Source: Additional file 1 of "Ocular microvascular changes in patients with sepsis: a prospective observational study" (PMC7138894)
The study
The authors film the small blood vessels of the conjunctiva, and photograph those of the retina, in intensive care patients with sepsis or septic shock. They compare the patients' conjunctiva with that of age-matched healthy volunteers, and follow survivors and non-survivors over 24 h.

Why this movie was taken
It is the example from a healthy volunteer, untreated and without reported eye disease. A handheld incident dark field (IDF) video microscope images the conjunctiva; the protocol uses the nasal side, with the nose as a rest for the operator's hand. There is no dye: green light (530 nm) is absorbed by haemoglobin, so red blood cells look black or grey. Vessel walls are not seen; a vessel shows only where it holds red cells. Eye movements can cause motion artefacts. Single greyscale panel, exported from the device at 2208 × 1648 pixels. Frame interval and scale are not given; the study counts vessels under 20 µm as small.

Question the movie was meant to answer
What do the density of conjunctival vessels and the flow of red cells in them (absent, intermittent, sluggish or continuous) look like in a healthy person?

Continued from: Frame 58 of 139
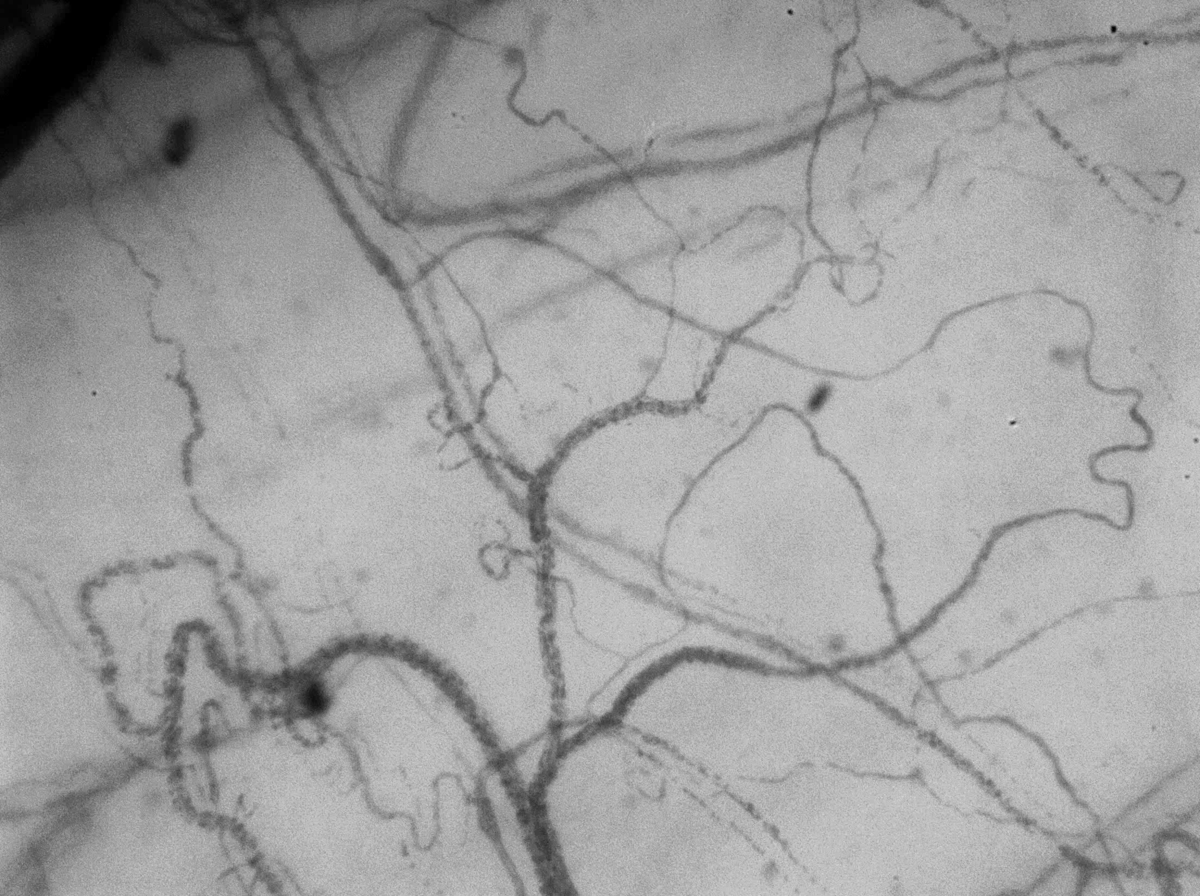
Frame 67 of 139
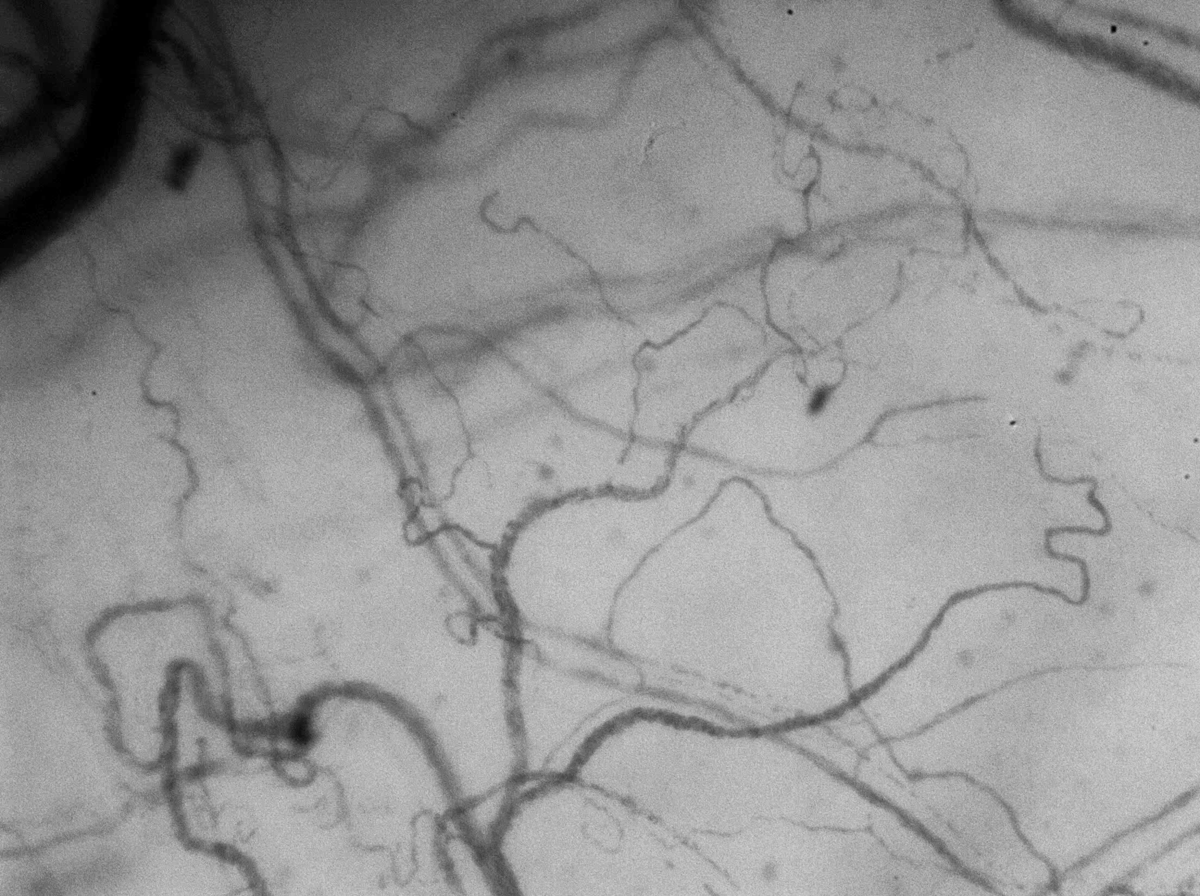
Red cells pass in trains through several small vessels before the conjunctiva slides. The compact train in the winding vessel moves on toward the tortuous tributary, and a finer column follows. Its last stretch stays filled until the slide blurs it, so its faintness at the end need not mean lost cells.

The thin vessel along the paired vessels empties above the coil, while the coil and the short vessel to the grainy branch fill with a nearly continuous column. This repeat supports the drainage route, and the branch's collecting role, inferred before. Above the fine link, a plasma gap and then a new train run down from the hooked segment; cells again reach the fork and the arch, now densely filled.

Late on, the membrane shifts abruptly and the grainy branch moves closer to the trunk, probably through eye movement or probe drag; wide vessels new to the view enter at its edge. Blur smooths the grain in the columns. The large loop on the far side now shows a break past its apex, probably another plasma gap, since blur alone would not cut a single vessel so sharply. The trunk stays filled.

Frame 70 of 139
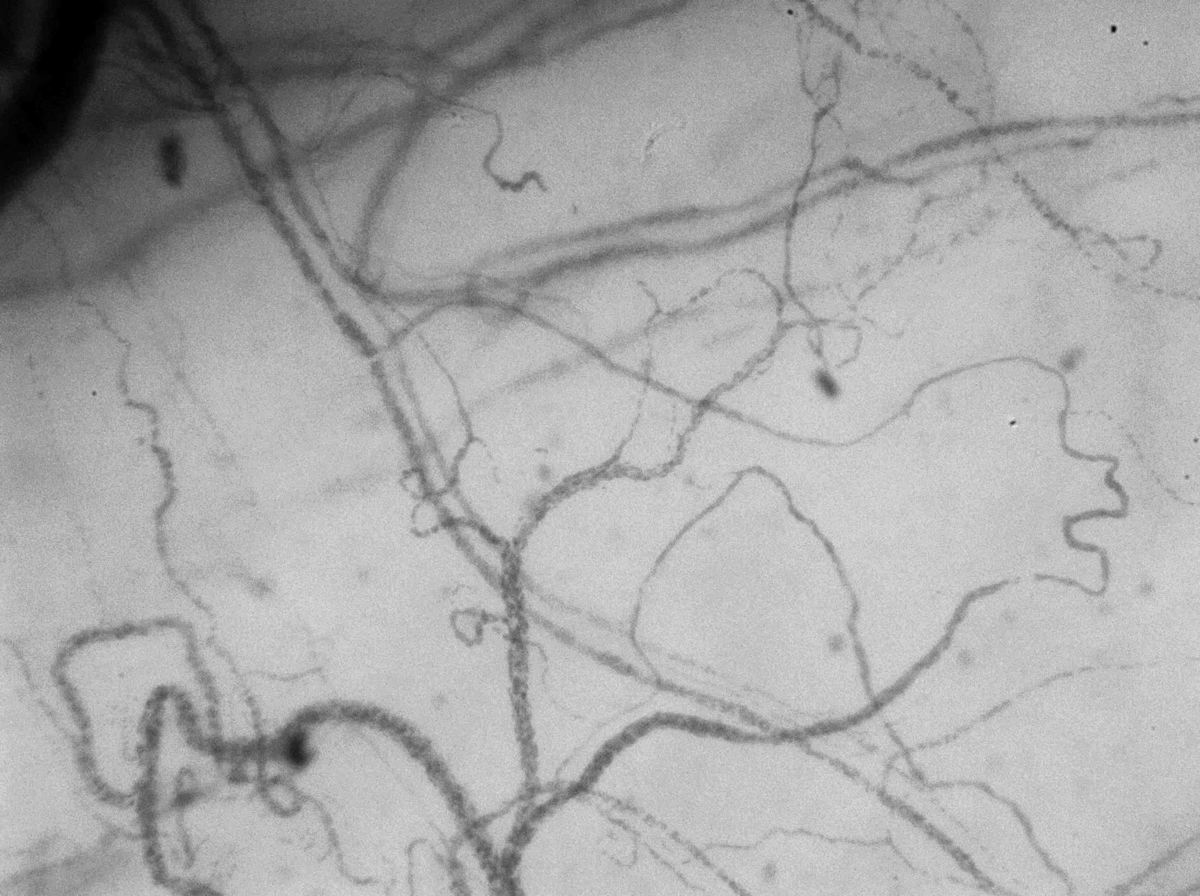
A plasma gap sweeps through the large far-side loop. The break past its apex closes, a gap then lies among the serpentine bends, next at their last turn and finally beyond them, with red cells filling in behind. The vessel again drains toward the trunk, strengthening the trunk's collecting-venule role. The gap covers more than 100 µm per frame by this camera format's usual pixel size, several times the pace in the winding vessel. This fits a through-route supplied straight from the paired vessel, so neighbouring vessels of one healthy network carry cells at very different speeds.

The hooked vessel repeats its pattern: a compact train advances behind a plasma gap, and the densely filled link and arch become beaded, as expected if cells ahead have left into the grainy branch. In the winding vessel, dense cells return, and its last stretch reappears as focus recovers.

The conjunctiva slides again mid-interval, stretching the upper network away from the trunk without visibly stopping flow. Sharper focus reveals coarse grain and short gaps in one paired vessel, so its altered texture need not mean newly formed red-cell aggregates.

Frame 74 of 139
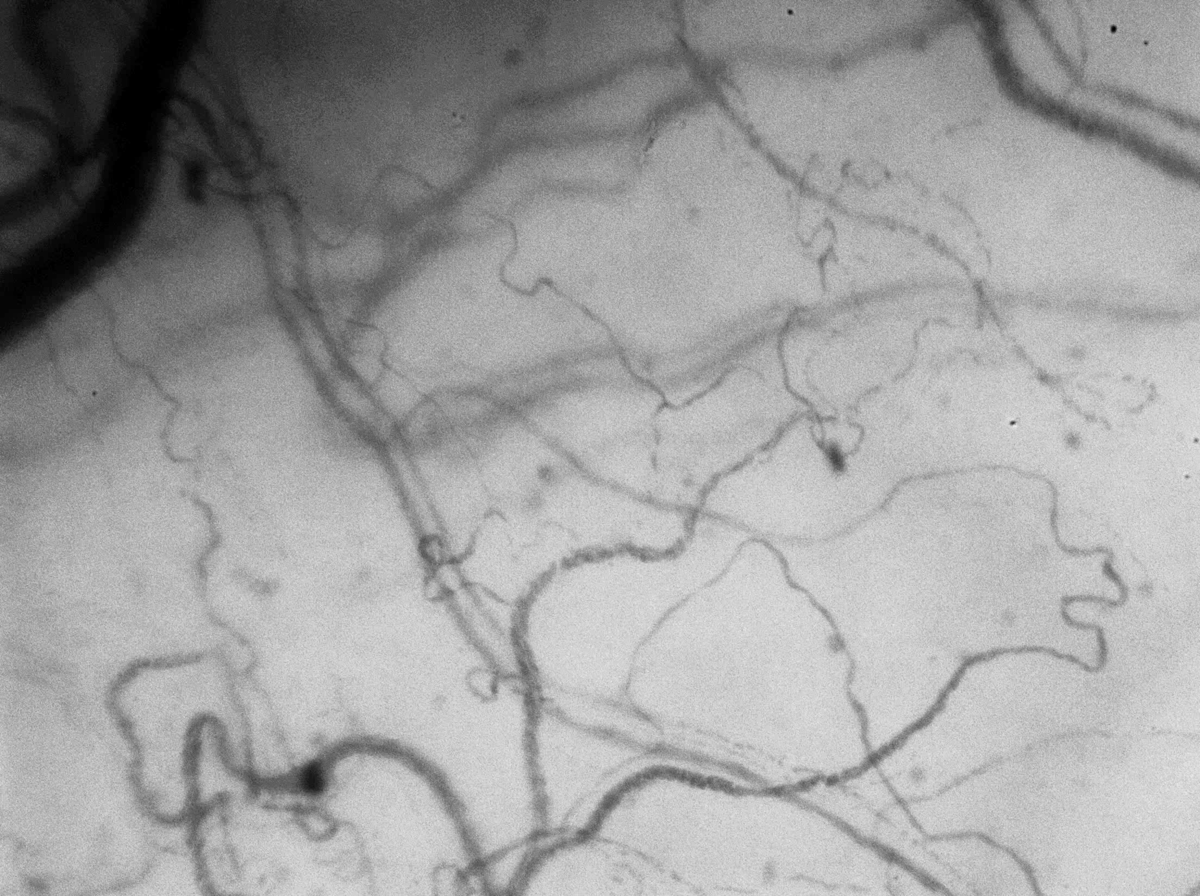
Red cells complete a delivery through the hooked vessel before the conjunctiva slides abruptly. The front of a thin train leaves the hook and lengthens step by step across the earlier plasma gap. By the last frame it reaches the fine link and extends partway into the arch, where a short gap remains ahead. This is the clearest support yet for flow toward the grainy branch, with cells arriving in pulses rather than stalling.

The coil's short outlet to the grainy branch thins while another dense group gathers in the coil, probably the next train. In the winding vessel the dense column moves on and a short gap follows, so its supply still fluctuates. The large far-side loop's gap has gone and the column there is continuous again.

In the final step the upper network shifts toward the trunk much more than the trunk itself moves, compressing the membrane between them, probably through eye rotation or probe drag. Filling persists; the smoother grain is partly blur.

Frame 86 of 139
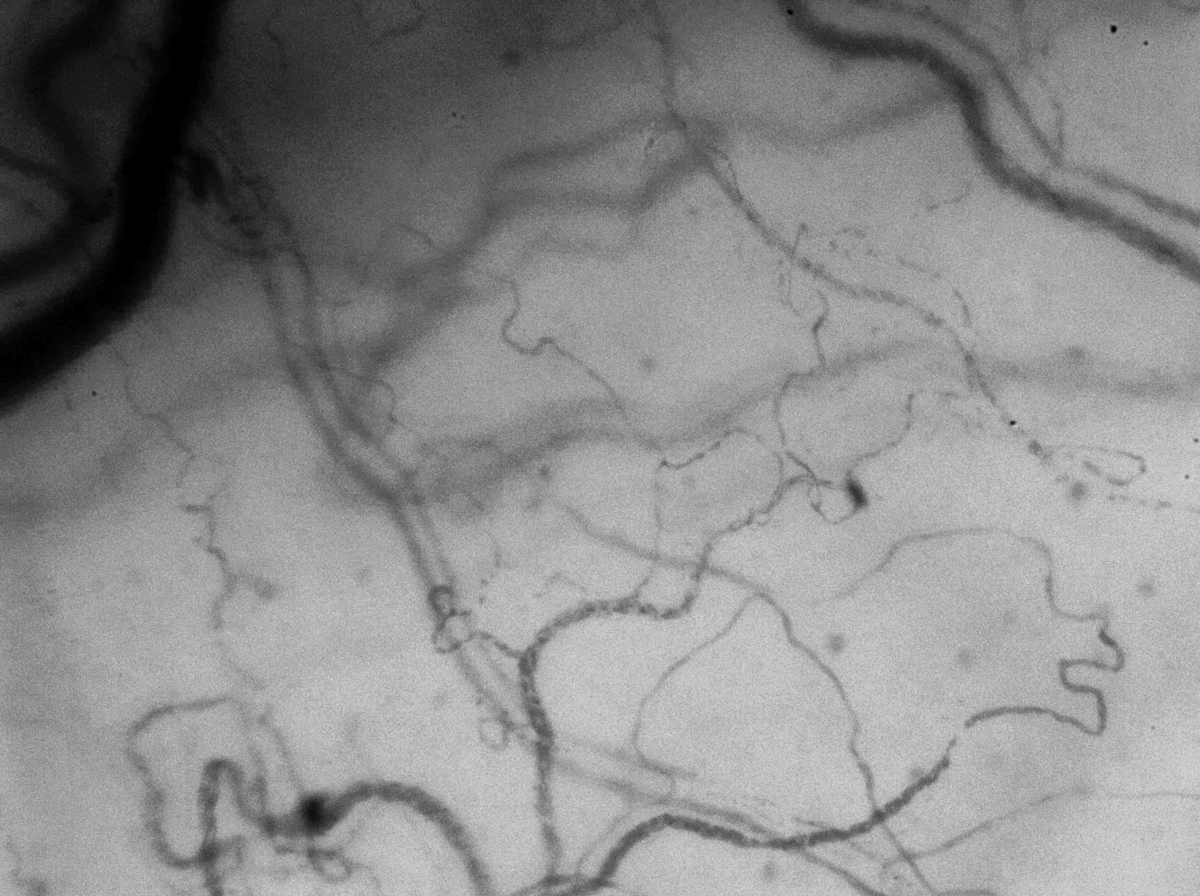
Red cells continue to cross the large far-side loop in an uneven stream. Its filled column breaks beyond the apex, and that plasma gap then passes through the serpentine bends and into the segment leading to the trunk, while cells refill behind it. This repeat passage strengthens the evidence for drainage toward the collecting trunk. In the winding vessel, a nearly continuous column breaks late on, as a dense train comes down behind a short gap, so supply there still pulses without arresting.

Mid-interval, the conjunctiva slides and deeper vessels come into focus, probably through eye movement or probe pressure. A wide band crossing behind the network then resolves into grainy columns with gaps, showing that its smooth look was blur. The slide and blur then largely reverse, with filling maintained.

The loop's knot shifts and rotates relative to both vessels and fixed specks, so it is probably loose surface or tear-film debris rather than a mark on the optics.

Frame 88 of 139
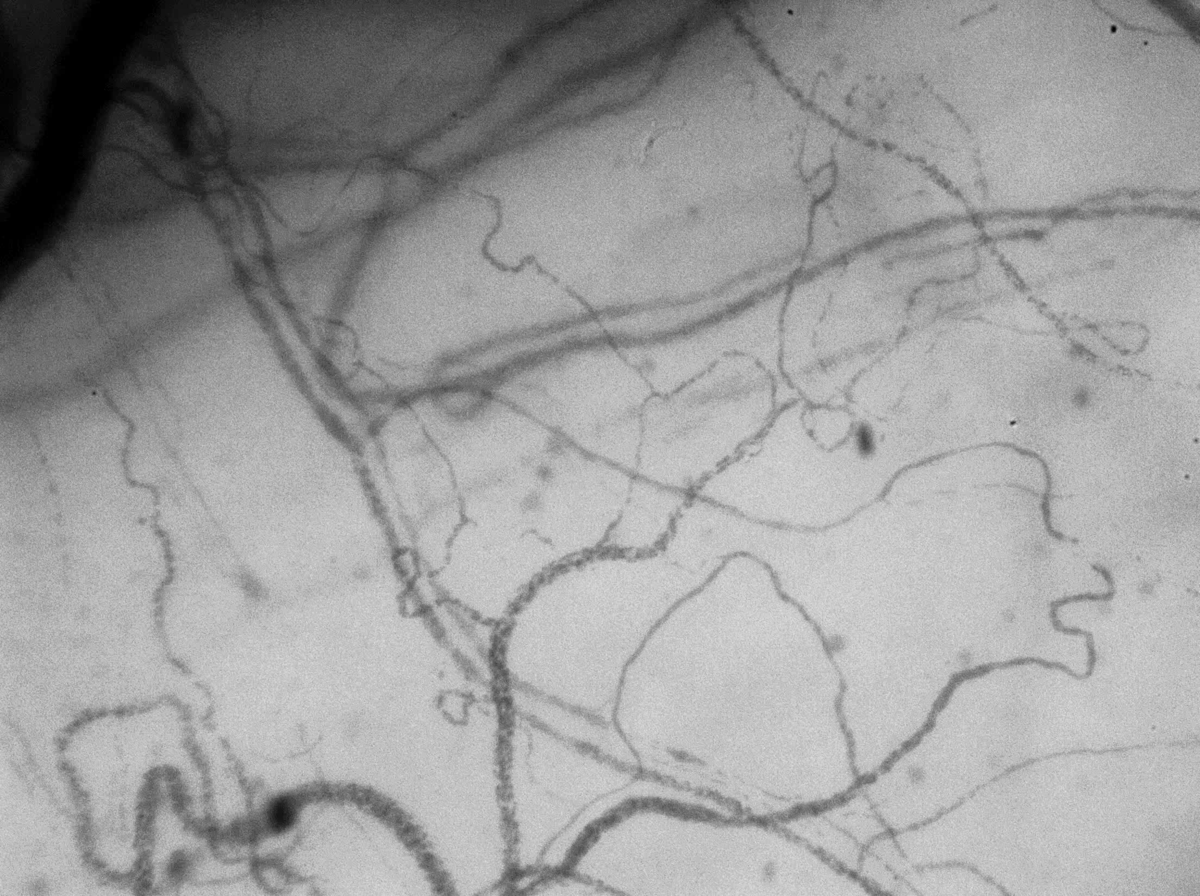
The eye probably turns beneath the conjunctiva, carrying deeper vessels farther than the superficial network. This differential slide, consistent with loose attachment, separates overlapping layers. The wide, blurred band behind the network sharpens into two parallel, grainy columns that appear to meet the paired vessels, though a crossing remains possible.

The slide also clears the route into the large far-side loop. The arching vessel, which seemed to touch a neighbouring arch, pulls clear of it and can be followed from the paired vessels into the loop, so that contact was probably a crossing and the arching vessel is the loop's supply. Red cells have filled most of the plasma gap near the trunk, while another short gap crosses the apex and reaches the entrance to the serpentine bends, so delivery remains pulsed.

In the winding vessel, the dense train nears the last stretch behind its short gap, although sharper focus may exaggerate the filling. Filling persists through the slide, with no sign of arrest.

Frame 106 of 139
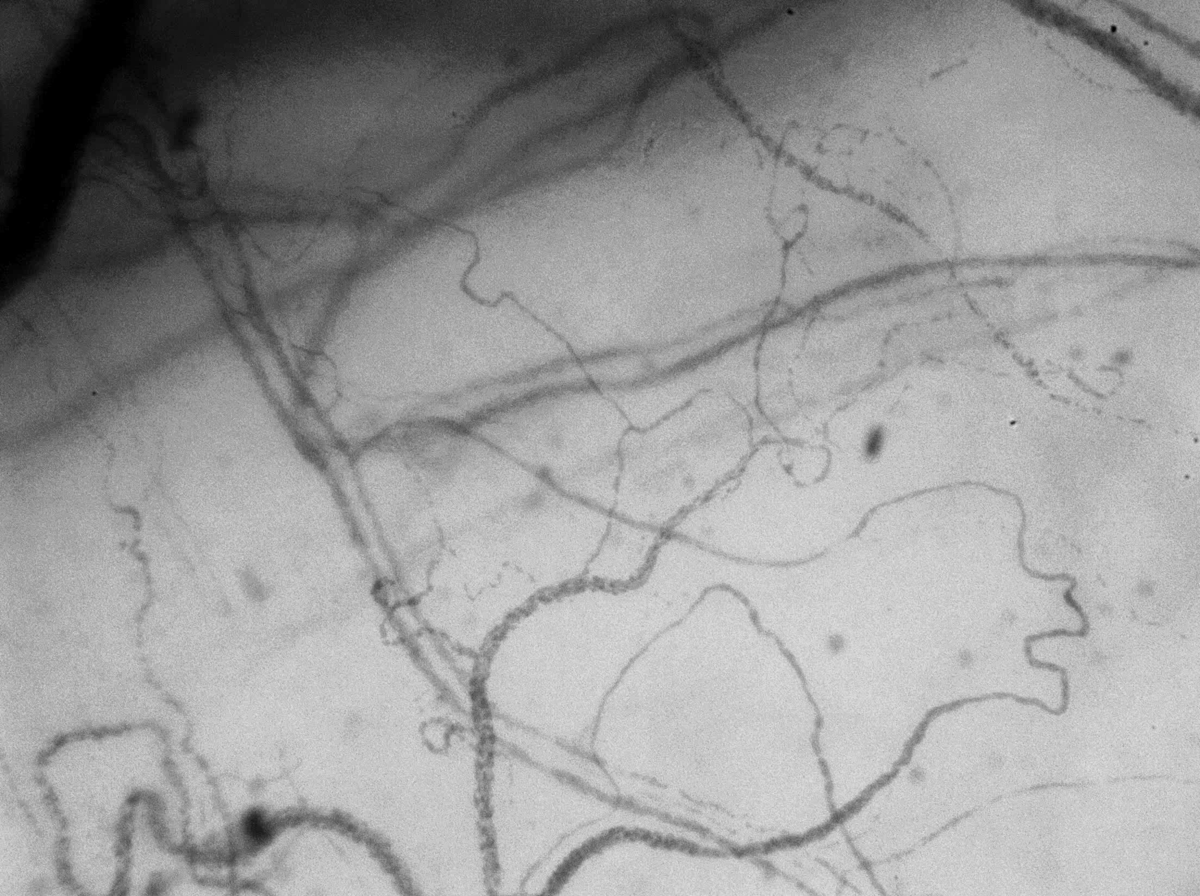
Red cells keep arriving in pulses, and two plasma gaps drain through the large far-side loop. The gap at the entrance to the serpentine bends runs into the segment leading to the trunk while the bends refill; a second, shorter gap then passes the apex and bends along the same route, and the loop ends continuous. In the hooked vessel, a broken column becomes almost unbroken, and the fine link and arch darken, as expected when a train reaches the grainy branch. In the winding vessel, the tail of a dense train moves toward the tributary, a sparser column follows, and a further compact train enters upstream.

Larger movements between conjunctiva and deeper tissue separate overlapping layers. I earlier thought the wide, double-columned band might join the paired vessels; it instead bends sharply into the deep oblique branch, so that contact was probably a crossing. In the thinner of its two columns a plasma gap travels toward that bend, showing that the deeper vessel is perfused too.

An abrupt mid-interval slide, probably from eye movement, blurs this deep layer and largely reverses before a smaller shift follows. Filling persists afterwards, so the movement causes no visible lasting arrest.

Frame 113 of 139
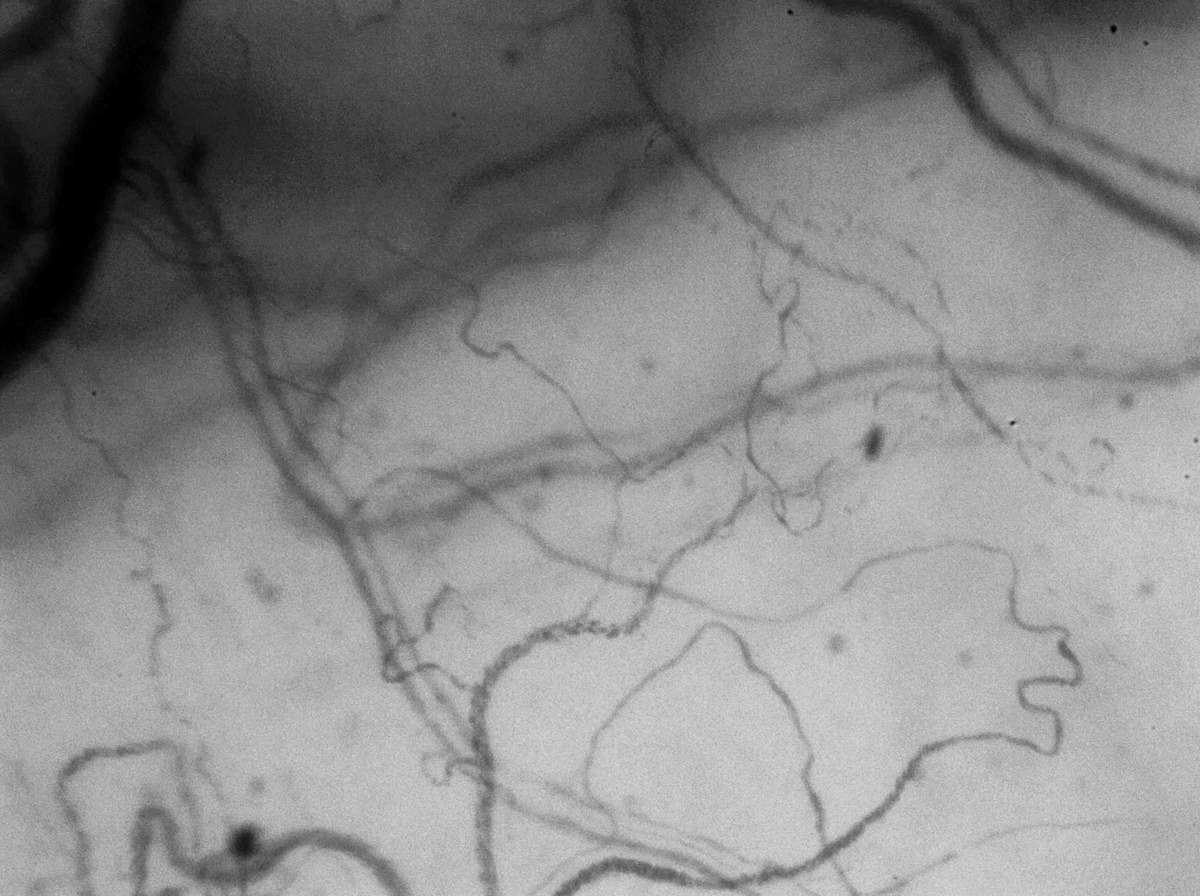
Red cells complete another delivery through the hooked vessel. Its nearly continuous column breaks into short groups below the hook, then a new train grows out across the plasma gap and, by the end, reaches the fine link. The arch meanwhile becomes sparse and beaded, as expected if the previous cells have drained into the grainy branch. This repeat again supports pulsed supply rather than stalled flow, probably from uneven cell sharing upstream.

A compact dark column now occupies the limb above the coil on the paired vessels, probably the next train heading for the branch. The winding vessel's last stretch keeps a beaded column until the final slide blurs it, so cells are still reaching the tributary.

In the final step the conjunctiva slides abruptly toward the trunk and compresses: the hooked vessel travels more than twice as far as the lower grainy branch, while the trunk lies at or beyond the edge of view. The wide deep band travels farther than the hook above it, again indicating layers sliding separately, probably with eye rotation or probe drag. Its sharp bend blurs, but the main columns remain filled; the loop stays continuous, with no visible arrest.

